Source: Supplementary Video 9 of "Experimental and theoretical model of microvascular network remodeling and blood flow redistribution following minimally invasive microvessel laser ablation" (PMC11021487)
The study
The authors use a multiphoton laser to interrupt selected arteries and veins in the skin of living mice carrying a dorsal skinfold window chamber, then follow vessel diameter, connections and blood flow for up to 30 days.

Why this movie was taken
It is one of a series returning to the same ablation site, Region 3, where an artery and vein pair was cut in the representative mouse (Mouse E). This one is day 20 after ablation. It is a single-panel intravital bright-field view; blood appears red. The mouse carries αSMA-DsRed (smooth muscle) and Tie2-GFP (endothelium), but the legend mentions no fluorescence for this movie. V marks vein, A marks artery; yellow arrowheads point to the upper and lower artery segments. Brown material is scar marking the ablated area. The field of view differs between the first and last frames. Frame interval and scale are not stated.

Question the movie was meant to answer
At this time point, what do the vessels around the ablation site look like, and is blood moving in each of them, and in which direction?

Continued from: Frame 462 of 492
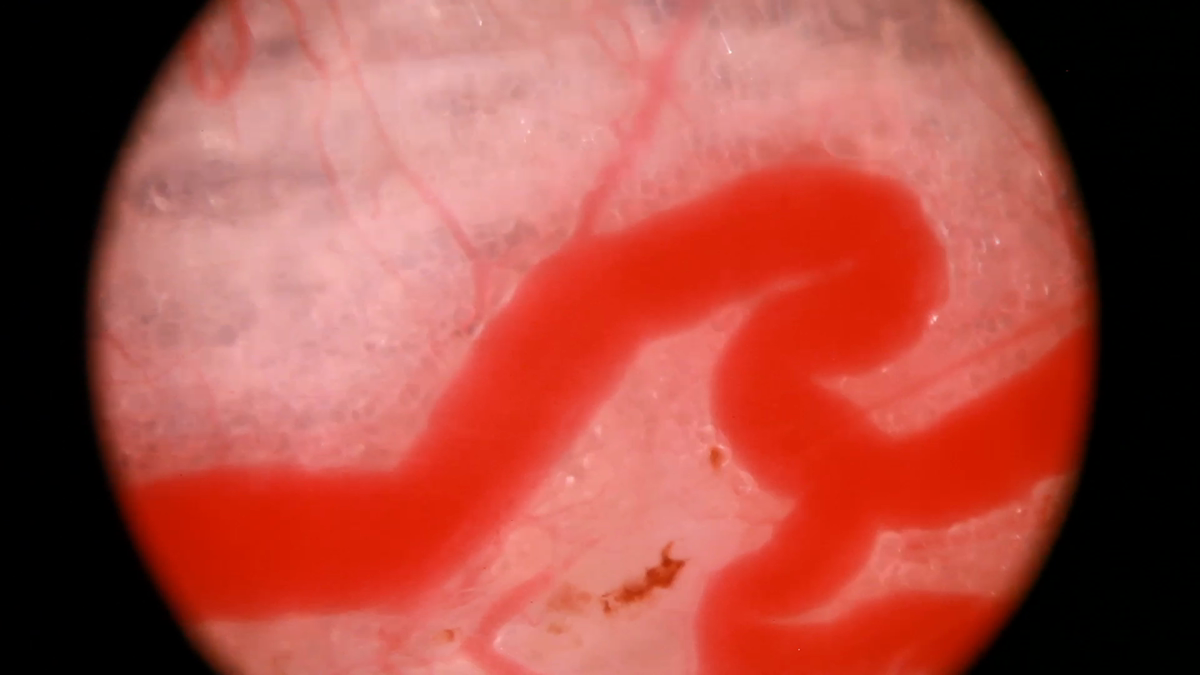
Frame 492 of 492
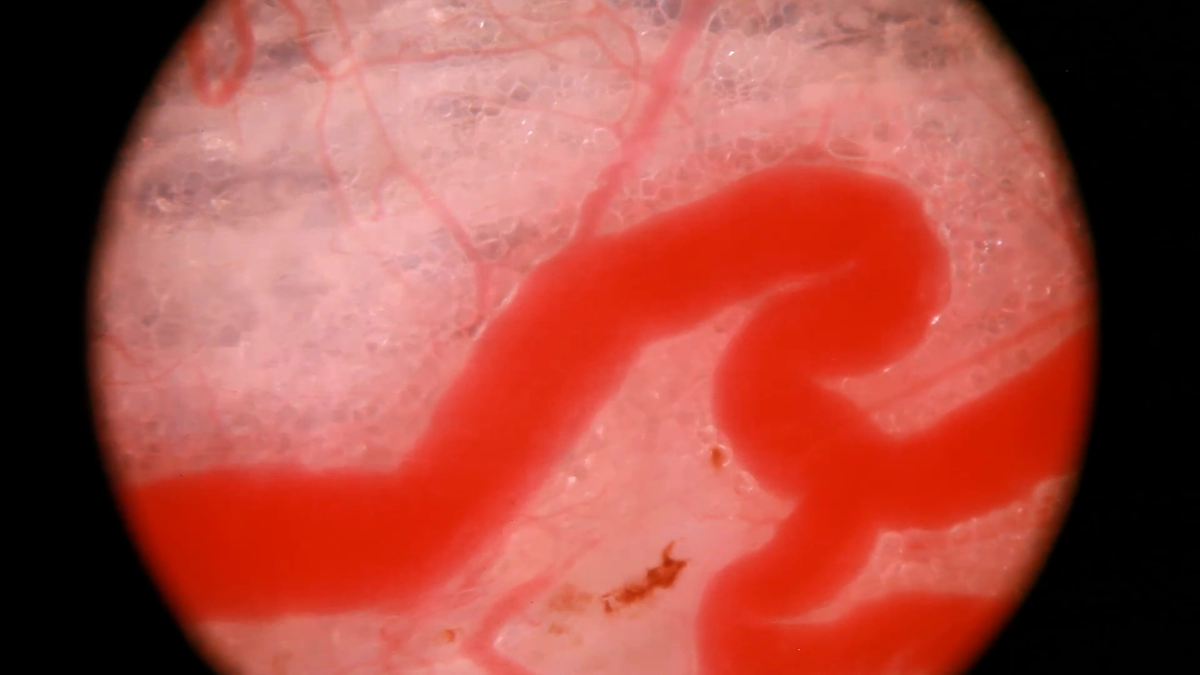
The tissue on the outer side of the detour drains into the vein. As the view settles, a pale trunk stands out among honeycombed adipocytes, and red cell texture travels along it into the detour. This identifies it as a tributary venule, and the slender branches meeting it are probably its feeders, although their own flow is not readable. The forked vessel nearby also carries cells toward the vein, about three times more slowly, and one limb of the fork reaches the vein's margin. These vessels emerge with the adipocytes as the view moves and sharpens, so this is not new perfusion or growth.

The rest of the circuit keeps working as before. The near-side vein streams out of the field, and the labelled upper artery still carries blood toward the venous bend. The detour and the lower artery's hook keep their calibre and filling. By day 20 the venous path is continuous around the scar and conducting blood, but no artery-to-artery bridge is visible, and where each artery's blood finally leaves is not shown.

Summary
In skin, arteries deliver blood through capillaries to veins, and cutting a path pushes flow into connected vessels. By day 20 a wide venous channel curves around the scar through a hairpin and S-bend, linking the near-side vein with two far-side limbs and a descending branch. Its calibre is about that of the near-side vein. In the day-6 movie of the same site, this route is a much narrower, kinked chain of vessels, only about half as wide as the near-side vein. The collateral has therefore enlarged. Both labelled arteries are far narrower, and no artery-to-artery bridge is visible.

From frame 1 to about 437, calibre, filling, connections and flow held steady, and focus changes explain the fine vessels that came and went. The view crept from about frame 440, moved quickly through 459–461 and came to rest by 463, most likely because it was repositioned. By 492 it showed more of the bed on the detour's outer side. No clock or interval is given, so times are frames only.

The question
The movie answers most of it. Blood moves in both arteries, toward the wound: the lower artery runs from the field edge to the hook and almost to its tip, and the upper one runs to the venous bend, roughly twice as fast. The authors' legend calls both flows reversed. The movie alone shows the direction but has no pre-ablation reference. On the venous side, both far-side limbs flow toward the bend, and the detour and near-side vein flow out of the field. A tributary trunk and a forked venule drain into the outer edge, and a slender vessel on the scar-facing margin carries blood away from the wound.

Dense venous cores hide motion, so vein direction is read at the walls and inferred through the S-bend. The descending branch probably flows toward the bend, on weaker evidence. Absolute speed, and the final outlet of each artery, are not answered.

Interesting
1. The lower artery carries steady flow into an end with no visible bridge (frames 1–455). It probably empties through capillaries into small venules: a curled vessel creeps toward the near-side vein, and the margin vessel also carries blood away from the wound. The flow is clear, the connection is not. Depth stacks of Tie2-GFP with an injected tracer would show the junctions.

2. The vein rebuilt a wide detour while the arteries show no comparable bypass (frames 1, 313; day 6 for comparison). High flow through the collateral may have driven its widening. The window chamber may contribute, since arterioles and venules enlarge after its implantation in wild-type mice [PMC3454326]. The widening is clear, its cause is not. Flow velocity measured through day 30, with uncut veins in the same chamber as controls, would test this.

3. A pale oblique line stays fixed in the lower venous limb while blood passes it (frames 1, 155, 313). It could be a wall fold, an overlapping vessel edge, a valve leaflet or a stable boundary between streams. Its persistence is clear, its identity is not. Endothelial imaging in depth would reveal a fold or leaflet, and labelled red cells would reveal separate streams.

